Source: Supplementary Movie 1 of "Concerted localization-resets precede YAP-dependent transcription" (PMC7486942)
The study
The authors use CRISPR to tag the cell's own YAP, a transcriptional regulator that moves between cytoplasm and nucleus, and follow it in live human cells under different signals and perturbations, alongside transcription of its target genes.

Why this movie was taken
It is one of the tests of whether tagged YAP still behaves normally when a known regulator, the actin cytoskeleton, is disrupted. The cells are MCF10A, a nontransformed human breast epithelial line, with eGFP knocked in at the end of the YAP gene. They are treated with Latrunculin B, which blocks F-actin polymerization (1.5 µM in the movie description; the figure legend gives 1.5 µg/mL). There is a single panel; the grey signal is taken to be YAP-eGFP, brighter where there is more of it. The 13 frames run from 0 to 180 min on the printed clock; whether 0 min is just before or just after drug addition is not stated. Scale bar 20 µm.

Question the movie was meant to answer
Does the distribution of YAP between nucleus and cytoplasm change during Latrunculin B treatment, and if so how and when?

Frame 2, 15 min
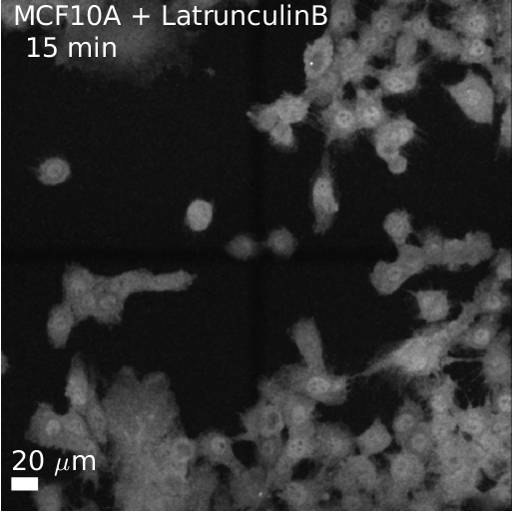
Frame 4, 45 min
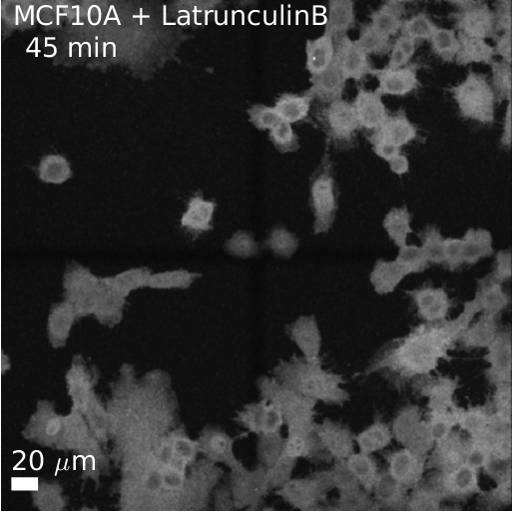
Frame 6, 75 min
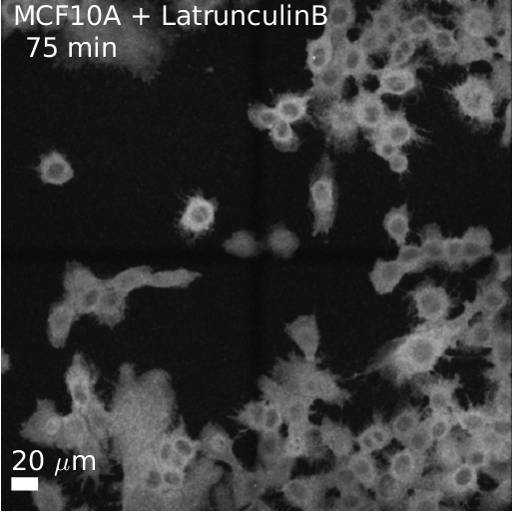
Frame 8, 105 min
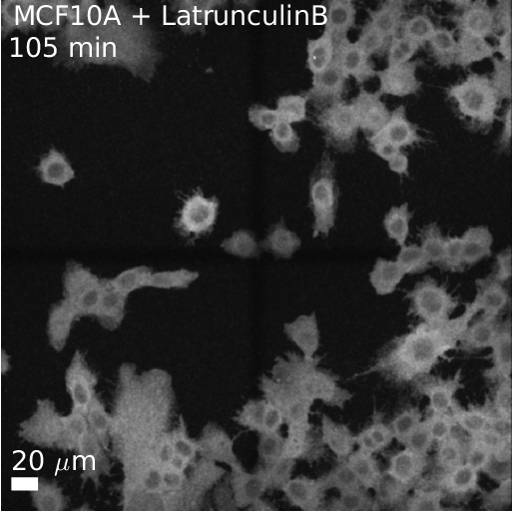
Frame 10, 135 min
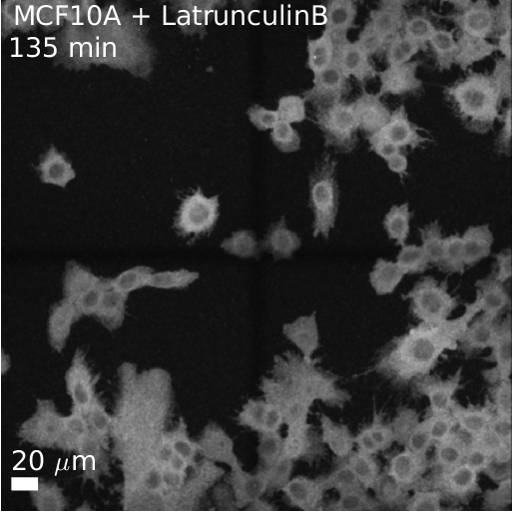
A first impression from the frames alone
Candidate binucleate cell: two small YAP-poor nuclei appear side by side in one outline that was uniform at 15-30 min. Seen: at 15 and 30 min this cell is compact, fairly bright and shows no clear nucleus. By 45 min two small dark discs lie side by side inside what looks like one outline, and the pair stays together to 180 min. The notes do not describe it. Established: an open mitosis mixes nuclear and cytoplasmic pools, and cytokinesis needs F-actin, so a cell dividing in Latrunculin can end with two nuclei. Inference: the cell may have been in late mitosis when actin failed and then rebuilt two nuclei. If so, both nuclei were already YAP-poor when first visible, which would mean low import from assembly onward rather than emptying of a filled nucleus. Two nuclei in one cytoplasm would also give an internal test of whether import-export balance is set by the cell or by each nucleus. Two overlapping cells or one lobed nucleus remain possible.

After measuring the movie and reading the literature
Three probably dividing cells each end with two nuclei
In an actin-blocking drug, three of three cells that had no clear nucleus at the start, and were probably dividing, each ended with two small side-by-side nuclear shadows low in YAP and no visible split, but whether the new nuclei briefly filled with YAP first cannot be told from this movie.

No DNA marker, membrane marker or same-experiment vehicle control exists, so mitosis, shared cytoplasm and the role of actin are inferred, not seen.

The observation is real. At 0 min, a frame the first reader did not use, the cell is large and rounded with a faint broad centre, while its neighbours have sharp bright nuclei. An untreated cell in Movie 4 looks like this shortly before it rounds and divides. By 45 min two small dark discs appear; from 60 to 180 min they stay 8-10 um apart with no dark seam. The uniform look at 15-30 min is not diagnostic, because interphase nuclei cross N/C 1 then.

Three of three cells that I picked by eye at 0 min as lacking a clear nucleus later show two discs. At 60 min six of six discs are smaller than 29 of 29 tracked dark nuclei. In two of three a dark bar lies across the later disc axis one frame earlier, as a chromosome plate would. Two untreated divisions, one each in Movies 4 and 2, gave clearly separate cells. I conclude that these were probably mitotic cells that rebuilt two nuclei without visible cleavage (about 78%; one shared cytoplasm about 65%).

Some results count against this. Disc area nearly doubles by watershed (78 to 151 px), but the method used on the controls gives x1.42 for the candidate, x1.24 and x0.97 for the other two, and 1 of 29 controls grew more than x1.42. Cell 3's discs come together into a bilobed region, so a lobed nucleus remains possible there.

The YAP claim is the weakest part. The nuclei are low once resolved and settle near 0.7, like their neighbours. But in two of three cells two bright lobes sit where the discs appear 15 min later. These may be cytoplasm beside a chromosome plate or nuclei briefly full of YAP; 15 min steps cannot decide. Condensed chromatin also excludes YAP by itself (Fig. 7). In untreated cells one Movie 4 daughter regains nuclear YAP within a frame and its sister is merely not dark.

The paper shows YAP leaving nuclei in Latrunculin (Fig. 1g,h) and in normal mitosis, but not division under the drug in the text and supplements I read or searched. Failed cytokinesis after actin loss is established knowledge, and its link to LATS2 and YAP is reviewed in PMC9959281. Neighbours that did not divide also lose nuclear YAP, so the drug alone may explain it. What is left is a modest, testable case: three cells, one movie.

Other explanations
1. Late, partial or unresolved cleavage giving closely apposed daughters, about 15%. For: no membrane marker. Against: no furrow or gap in the frames, while both untreated divisions give separate cells.
2. Two overlapping cells, about 10%. For: one plane, and touching cells elsewhere often lack a seam. Against: neighbours track individually and one body lies there at 0 min.
3. One lobed interphase nucleus, about 10%; most plausible for cell 3, whose discs come together, and helped by the weak like-for-like growth. Against for the candidate: bridge stays visible to 180 min and there is no sharp nucleus at 0 min.
4. Binucleate interphase cell from the start, about 5%. For: two bright lobes at 30 min. Against: no two bright nuclei at 0 min, whereas multinucleate cells are obvious in Movie 4.
5. Rival on YAP only: two new nuclei filled and then emptied between 15 and 45 min, about 40%; supported by the bright lobes in 2 of 3 cells, opposed by the lack of lobes in cell 2.
6. Focus or display scaling, under 3%.

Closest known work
Nearest opened: PMC7486942 (source; passages and two figures read), same cells, same drug and YAP leaving chromosomes in normal mitosis; it does not treat division under the drug. PMC9959281 (review, opened): after cytokinesis failure extra centrosomes alter RHOA/RAC1 signalling and activate LATS2, which inhibits YAP/TAZ, citing Ganem et al. 2014 (not opened). Same: failed cytokinesis with inactive YAP. Differs: here mononucleate neighbours lose nuclear YAP too, so tetraploidy is not needed. Abstract only: PMC9323417 (actin blocker disrupts cytokinesis), PMC9287415 (BRAF suppresses cytokinesis), PMC9377710 (F-actin and bilobed nuclei in frog extract). Left as new: only that three probably mitotic cells were caught under Latrunculin in a live YAP movie.

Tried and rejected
Uniformity at 15-30 min as proof of mitosis: rejected. Growth as a decisive test: downgraded, because the x1.9 is from watershed, while the method used on the 29 controls gives x1.42, x1.24, x0.97, and some controls grow. Watershed on four single control nuclei: one stable (172 to 173 px), one rising 160 to 231, two failing late. First area method merged cell 2's discs. 'Never filled with YAP': withdrawn, because of bright lobes in 2 of 3 cells. Nuclear refill in controls is narrower than first stated: Movie 4's upper daughter has centre/edge about 1.2 one frame after cleavage, but the lower daughter is flat (about 80 throughout, not dark); Movie 2's daughters were judged by eye. Other close nuclear pairs at lower left had no readable outline or 0 min state and were not counted. Equal sister discs do not tell whether cell or nucleus sets the balance.

